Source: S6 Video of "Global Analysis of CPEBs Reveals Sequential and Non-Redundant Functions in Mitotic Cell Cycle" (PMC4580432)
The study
The authors deplete each of the four CPEB proteins, which bind an element (CPE) in the 3'UTR of mRNAs and regulate their translation, one at a time in cultured human HEK-293 cells with IPTG-inducible shRNAs, and examine the cell cycle and the translation of a reporter mRNA.

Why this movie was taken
It is the control for the reporter films of CPEB-depleted cells. The cells stably carry two reporters: a destabilised GFP (fluorescence half-life about 2 h) with a CPE-containing cyclin B1 3'UTR, and a destabilised RFP (half-life 8-12 h) with a control 3'UTR. Brightness reports the amount of each protein. Live spinning-disk confocal imaging, one image every 10 min according to the methods; no clock or scale bar is visible in the first and last frames. Two greyscale panels side by side appear to show the same cells in the two channels; they are unlabelled, and which is GFP (probably the left) is not certain.

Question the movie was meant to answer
Do the levels of the two reporter proteins change over time in control cells as they go through the cell cycle, and if so, when?

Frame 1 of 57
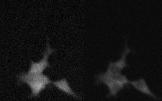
These are control HEK-293 cells with all four CPEB proteins intact, each making two reporter proteins that differ in their mRNA's 3'UTR. CPEBs bind the CPEs of the cyclin B1 3'UTR and, as known from oocytes and other cells, can hold such an mRNA silent with a short poly(A) tail or promote its polyadenylation and translation, often around entry into M phase. The CPE-bearing GFP should therefore show cell-cycle changes in translation, while the RFP, with its control 3'UTR, reports general expression. Each level reflects synthesis minus decay: GFP, with its 2 h half-life, can fall within a few hours of translation stopping, whereas RFP averages over a longer period.

At the start the cells appear to be in interphase: a small clump, its cell borders unresolved, sends out a tapering process and touches a spindle-shaped neighbour through a thin contact, and no cell is rounded for mitosis. Both reporters are already present throughout the cell bodies, so neither mRNA is fully silenced. The signal is stronger in the probable GFP panel, but different fluorophores and camera settings prevent comparing amounts. Later, rounding will thicken a cell and could brighten both reporters without new synthesis, so a change in GFP relative to RFP will be the more telling sign.

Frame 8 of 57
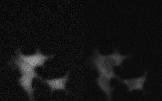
The cells stay in interphase for these 70 minutes and put their activity into crawling and reshaping. The clump's long upper process is pulled in within about 20 minutes and becomes a broad lobe, while its lower end draws out into a tail. The neighbour changes from a spindle to a compact, many-cornered cell, and its contact with the clump is lost and re-formed as a thin strand. Actin-driven protrusion and myosin contraction probably power this, as in other migrating cells. The clump now looks like at least two cells, one forming the lobe.

GFP summed over all the cells creeps up by about a tenth, while summed RFP rises only a few per cent. Summing over whole cells largely removes the effect of shape, so this is probably a small real gain in GFP. Without new synthesis, GFP would have lost about a third by now, so the CPE-bearing mRNA is already being translated fast enough to more than offset decay. RFP would have lost only about a tenth or less, so its steadiness says little about its synthesis.

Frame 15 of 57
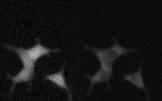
The cells remain in interphase and keep remodelling their protrusions and contacts. The strand joining the neighbour to the clump stretches thin and is lost within about 30 to 50 minutes. The neighbour becomes triangular, with long processes, and the clump narrows into an upper and a lower part that each extend fine processes, supporting the idea of at least two cells still attached.

RFP is weaker in a rounded area inside the upper lobe, where GFP is strongest. That area is probably an intact nucleus that admits GFP but largely excludes RFP, though overlapping cells with different expression could also explain it. Local GFP/RFP differences therefore need not mean different translation.

The cells go on accumulating GFP faster than RFP. The neighbour, which can be measured alone while detached, gains about a fifth in total GFP over these 70 minutes and only about 5% in RFP; the clump changes in the same direction but less. Shape cannot readily change one reporter's total and not the other's, so synthesis of the CPE-bearing reporter probably exceeds its loss in all the cells, well before any sign of mitosis. Slower GFP loss would look the same.

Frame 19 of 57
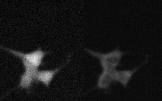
The upper cell compacts, and both its reporters brighten together, so this is probably mostly thickening and not a switch in translation of the CPE-bearing mRNA. Over about 40 minutes GFP in and around its centre strengthens by roughly 30% and RFP by at least as much, leaving their ratio there unchanged. The cell looks strikingly GFP-rich because the strongest GFP lies over the RFP-poor area, where RFP is largely kept out. Across all the cells together, GFP gains about 6% and RFP about 3%, so the slow general rise of GFP relative to RFP continues.

That area remains a distinct, RFP-poor oval, consistent with an intact nucleus and interphase. A second, fainter RFP-poor oval in the lower part, together with the differing GFP levels, supports at least two cells.

The neighbour meanwhile retracts its lower process, reaches toward the clump and joins its lower part within about 20 to 30 minutes, then broadens the contact. A trailing process is left on its far side, as in a crawling cell. No cell has rounded up.

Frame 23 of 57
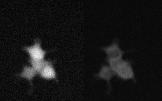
The three cells now draw together, and the lower one stands out as GFP-poor. The upper cell withdraws its long side process within about 30 minutes and becomes compact. Its GFP and RFP both end within about 5 to 10% of where they were, with the RFP-poor oval still visible, so its nucleus is probably intact and no separate rise in GFP shows in this interval.

The neighbour pulls in its trailing process, swings alongside the clump and becomes a plump oval. Its GFP and RFP each brighten by about 40%, as expected when a cell simply thickens. Its RFP looks more even in the latest frame, which could mean nuclear envelope breakdown but equally a change of focus or overlap.

The lower cell narrows its link to the others and stays GFP-poor, so the cells differ in GFP content. GFP summed over all of them rises by about 5% and RFP by about 2%, so the small gain of GFP over RFP goes on. None has divided.

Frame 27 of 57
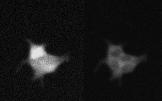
The upper cell becomes more compact, and both reporters strengthen in it: RFP by about a third, GFP by about a fifth, although GFP now touches the display limit, which hides part of its rise. Thickening explains a parallel change well, so this brightness is not evidence that translation of the CPE-bearing mRNA has been switched up in this cell. The RFP-poor oval persists, so its nucleus is probably intact and the cell still in interphase. Summed over all the cells, the rise of GFP relative to RFP since the start, about a quarter, levels off here.

The neighbour shows how strongly shape alone affects GFP: its signal drops as it stretches into a tail, jumps within 10 minutes as it snaps back and rounds, then falls again as it spreads. A 2 h half-life cannot produce such swings. RFP-poor areas are again visible in the lower cells, so the earlier even RFP in the neighbour was probably focus or overlap, not nuclear envelope breakdown.

The lower cell is drawn in, merging all into one compact clump, possibly of four cells. None has divided.

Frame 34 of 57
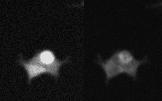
The upper cell now appears to enter mitosis: between about 300 and 320 minutes it withdraws its corners and becomes a smooth sphere, while its companions stay spread. As known from other cells, mitotic rounding combines loss of adhesion, cortical actomyosin tension and internal pressure. RFP in its centre roughly doubles over these minutes as the RFP-poor oval disappears, consistent with nuclear envelope breakdown letting RFP mix through the cell. A smaller dark patch then appears in the sphere, perhaps condensed chromosomes excluding RFP. Rounding before death is possible, but no blebbing is visible.

The jump in RFP belongs to this mixing and to thickening more than to synthesis, because RFP summed over all the cells rises only a few per cent during the rounding. GFP in the sphere is at the display limit, so its own change cannot be followed. Both reporters had been brightening together in this cell beforehand, so its GFP does not mark a clear pre-mitotic switch.

The GFP-richer lower cell, probably the former neighbour, brightens and dims again in both reporters as it compacts and spreads, so shape still explains most of its swings. No cell has divided.

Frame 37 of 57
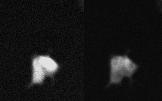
The upper cell divides, which confirms that its rounding was mitotic and makes death unlikely. Within 10 minutes the sphere becomes two similar-sized, GFP-rich daughters separated by a cleft, so anaphase and furrow ingression fall between images. The dark patch in the sphere's RFP was therefore probably condensed chromosomes. In the next 20 minutes the daughters elongate and press together until GFP no longer shows the cleft. They are probably re-adhering as they leave mitosis, rather than fusing again.

Both daughters inherit high GFP, as expected when cytoplasm is simply shared out: division halves the amount per cell, not the concentration. GFP is still near the display limit, and halting synthesis would remove only about a tenth in 20 minutes, so whether translation of the CPE-bearing mRNA falls after mitosis cannot yet be judged.

The GFP-richer lower cell narrows and brightens in both reporters, RFP at least as much as GFP. Compaction, with some overlap of its neighbours, probably accounts for this, so it is not evidence of new GFP synthesis before a mitosis of its own.

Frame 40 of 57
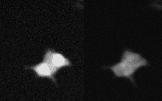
The clump spreads out and rearranges after the division, and its cells now differ sharply in GFP. Two compact GFP-rich areas sit at opposite ends, with GFP-poorer cytoplasm, probably one or more other cells, between and beside them. The upper area is probably one or both daughters, and the lower one the GFP-rich lower cell, which keeps its place in the clump from image to image, although borders are blurred.

The lower cell shortens and thickens, and both reporters brighten together: over 30 minutes RFP there rises by about 30%, while GFP climbs from graded levels to the display limit, which hides the rest of its rise. Compaction fits this best, so the brightening does not by itself show faster translation of the CPE-bearing mRNA. The cell has not rounded.

RFP becomes dimmer and more even over the upper part, too fast for an 8-12 h half-life, while RFP summed over all the cells does not fall; flattening, lost overlap or focus is therefore likelier than decay. GFP in the upper area stays bright. Stopping synthesis at division would have cost about a quarter by now, which saturation could hide, so post-mitotic translation remains unresolved.

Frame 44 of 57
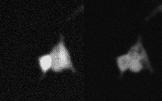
The GFP-rich cell at the upper end spreads into a broad triangle with drawn-out corners, and its bright area gives way to graded GFP within the last 10 minutes. Decay could remove only about 6% in that time. RFP also dims along its outer side, and GFP summed over all the cells does not fall, so flattening and dilution over a larger area are the likelier cause than a stop in translation. RFP-poor patches in its upper part may be interphase nuclei or simply thin regions.

The other GFP-rich cell shortens and swings its tail but keeps its corners and does not round, so its high GFP has not led to mitosis so far. Its RFP roughly matches that of the plump, GFP-poorer cell beside it. Thickness alone therefore cannot explain the GFP difference, and the two probably differ in GFP synthesis or loss.

This compact cell can be followed back through the clump to the lower cell, probably the former neighbour, so the daughters of the first division most likely lie within the triangular group. About 90 minutes after division, decay alone would have removed some 40% of their GFP; saturation and overlap still leave post-mitotic translation open.

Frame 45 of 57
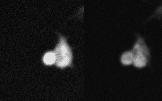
The GFP-rich cell beside the triangular clump now rounds up, probably entering mitosis. Within 10 minutes it withdraws its tail and corners and becomes a smooth sphere like the one that divided earlier. Its RFP looks slightly dimmer in the middle, which could be condensed chromosomes, but the contrast is too weak to be sure. Rounding alone is not proof of mitosis, and a division would settle it.

If it is mitotic, it is almost certainly the former lower cell: a daughter only about 100 minutes old could hardly have completed another cycle. In the hour or so before rounding its RFP rose together with its GFP, as the cell compacted, and GFP has been at the display limit since. As in the first cell, a selective rise of the CPE-bearing reporter just before M phase therefore cannot be shown.

The triangular clump contracts and regains GFP and some RFP, so its previous dimming was largely flattening, not decay.

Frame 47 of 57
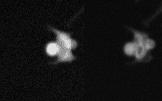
The rounded cell holds its smooth, spherical shape for at least 20 minutes without blebbing or dividing. This fits a cell assembling its spindle before anaphase, though mitosis still needs a division to confirm it. Its GFP stays near the display limit, so continued translation of the CPE-bearing mRNA cannot be read from it.

The clump beside it loosens and separates into cells with different reporter ratios. A small, round, GFP-poor cell emerges at its outer edge, with about half the sphere's GFP and about 60% of its RFP. A round shape alone therefore does not bring either reporter to the sphere's level. This cell is probably smaller or expresses less of both, with somewhat less GFP relative to RFP. Below it, RFP forms a ring around a dark oval, probably an intact interphase nucleus.

The spread cells, which probably include the daughters, now show GFP below the display limit. About two hours after division, decay alone would roughly halve it, but the GFP dimming over the last 10 minutes is too fast for decay; spreading and lost overlap probably contribute.

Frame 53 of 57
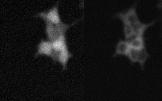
The rounded cell divides, confirming that its rounding was mitotic. Within 10 minutes the sphere becomes a two-lobed, GFP-rich body, and 10 minutes later it is two bright bodies joined by a narrow waist. One lies over or against a neighbour, so its larger size need not mean an unequal division.

The probable daughters then flatten and put out processes. Within about an hour RFP forms a ring around a dark oval in each, consistent with re-formed nuclei excluding RFP and a return to interphase.

Their GFP falls from the display limit to graded levels mostly within 20 to 40 minutes of division, but this is spreading, not loss of the protein. The group's area grows by about 60%, the brightest RFP dims by about 30% alongside the GFP, and the summed amounts of both reporters stay level or rise slightly. The movie therefore shows no drop in GFP amount as these cells leave mitosis, although some GFP was hidden at the display limit beforehand. The small, round GFP-poor cell flattens without visibly dividing. The middle of the clump remains GFP-poor despite comparable RFP, so cell-to-cell differences in GFP synthesis or loss persist.

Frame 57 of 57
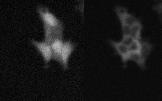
The cells stay in interphase, re-spreading and shifting over one another without rounding or dividing. The upper GFP-rich cell swings its process round and elongates, while the lower cells broaden into pointed corners. RFP outlines several dark ovals, probably intact nuclei.

The brightest GFP eases down slightly over these 40 minutes, but so does the brightest RFP, while the summed amounts of both reporters rise by about 5%. Decay alone would remove about a fifth of the GFP, and nothing is near the display limit now, so the CPE-bearing mRNA is probably still being translated about an hour and a half after the second division, fast enough to balance loss.

Four GFP-rich areas now surround GFP-poorer cytoplasm, as expected if they are the four daughters of the two divisions, though I cannot trace them all. If the first pair is among them, its GFP persists over three hours after division, which also points to continuing synthesis.

Overall, GFP gained on RFP slowly in the first four hours, even in the isolated neighbour, rather than in a burst before mitosis. Brightening of the dividing cells was shared by both reporters and so largely reflects compaction. GFP did not fall after either division in any way that spreading does not explain.

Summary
CPEBs bind the CPEs in the cyclin B1 3'UTR and can silence or activate the mRNA. GFP (half-life about 2 h) follows its synthesis fairly closely, while the control RFP averages over longer. For about four hours the interphase cells crawled, reshaped and gathered into one clump. Their summed GFP rose by nearly half and RFP by about a sixth, so the CPE-bearing mRNA was being translated faster than GFP was lost. One cell, already GFP-rich, rounded at 300–320 min, when RFP mixed into its nuclear area, and divided at about 340 min. A second, probably the former neighbour, rounded by 440 min and divided at about 470 min, so the cells cycled out of step. Both had brightened beforehand in GFP and RFP together as they compacted. The second pair of daughters dimmed mostly within 20–40 min by spreading, while summed GFP and RFP did not fall. By about 520 min RFP-poor ovals suggested re-formed nuclei. At 560 min the cells were spread interphase cells with graded GFP.

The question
The movie answers the question partly: both reporter levels change, but not in a clear cell-cycle pulse. GFP gained on RFP by about a quarter from the start to about 240 min (frames 1–25). This included the neighbour measured alone (about a fifth more GFP against 5% more RFP, frames 8–15), five hours before it rounded. That supports strong translation of the CPE-bearing mRNA in interphase, although slower GFP loss is possible. A selective rise just before mitosis is not shown: in both dividing cells RFP rose as much as GFP (frames 15–31 and 34–40), and display saturation then hid GFP. From about 310 min RFP kept rising while GFP levelled off, and by frames 51–57, with nothing saturated, the GFP/RFP ratio was back near its starting value. So relative GFP output eased at some point across the two mitoses, but the moment is hidden. GFP synthesis did not stop after division: summed GFP rose about 5% in the last hour, when decay alone would have removed nearly 30%. In the paper's film of the reporter without the CPE, GFP instead falls relative to RFP from the start, which fits a role for the CPE, but each film shows one small group. Only two divisions were seen, and the channel identity is inferred.

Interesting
1. Cells with similar RFP differ strongly in GFP, as in the compact and plump cells at about 430 min and the GFP-poor middle of the final group. This could reflect cell-cycle stage or stable differences in CPEB activity or reporter expression. I am fairly sure of the difference, not the cause. A cell-cycle sensor such as FUCCI, with reporter mRNA counted by FISH, would separate these.

2. RFP appears largely excluded from nuclei, whereas GFP enters, so a nucleus looks selectively GFP-rich until mitosis mixes the two. The RFP may be oligomeric and too large for nuclear pores, so local GFP/RFP ratios would mislead. I am fairly sure of the exclusion, less of the reason. A DNA dye, and the two fluorescent proteins swapped between UTRs, would test it.

3. GFP persists after both divisions, although ribosome profiling in another human cell line found general translation down by about a third in mitosis (PMC4548207), and CPEB1 is reported to be inactivated and CPEB4 activated by Cdk1 in M phase (PMC5089860). A mitotic dip of 30–40 min would barely dent a protein with a 2 h half-life, so one could go unseen here. I have moderate confidence. Unsaturated whole-cell GFP in z-stacks, a faster-decaying reporter and a mutated-CPE control would test it.

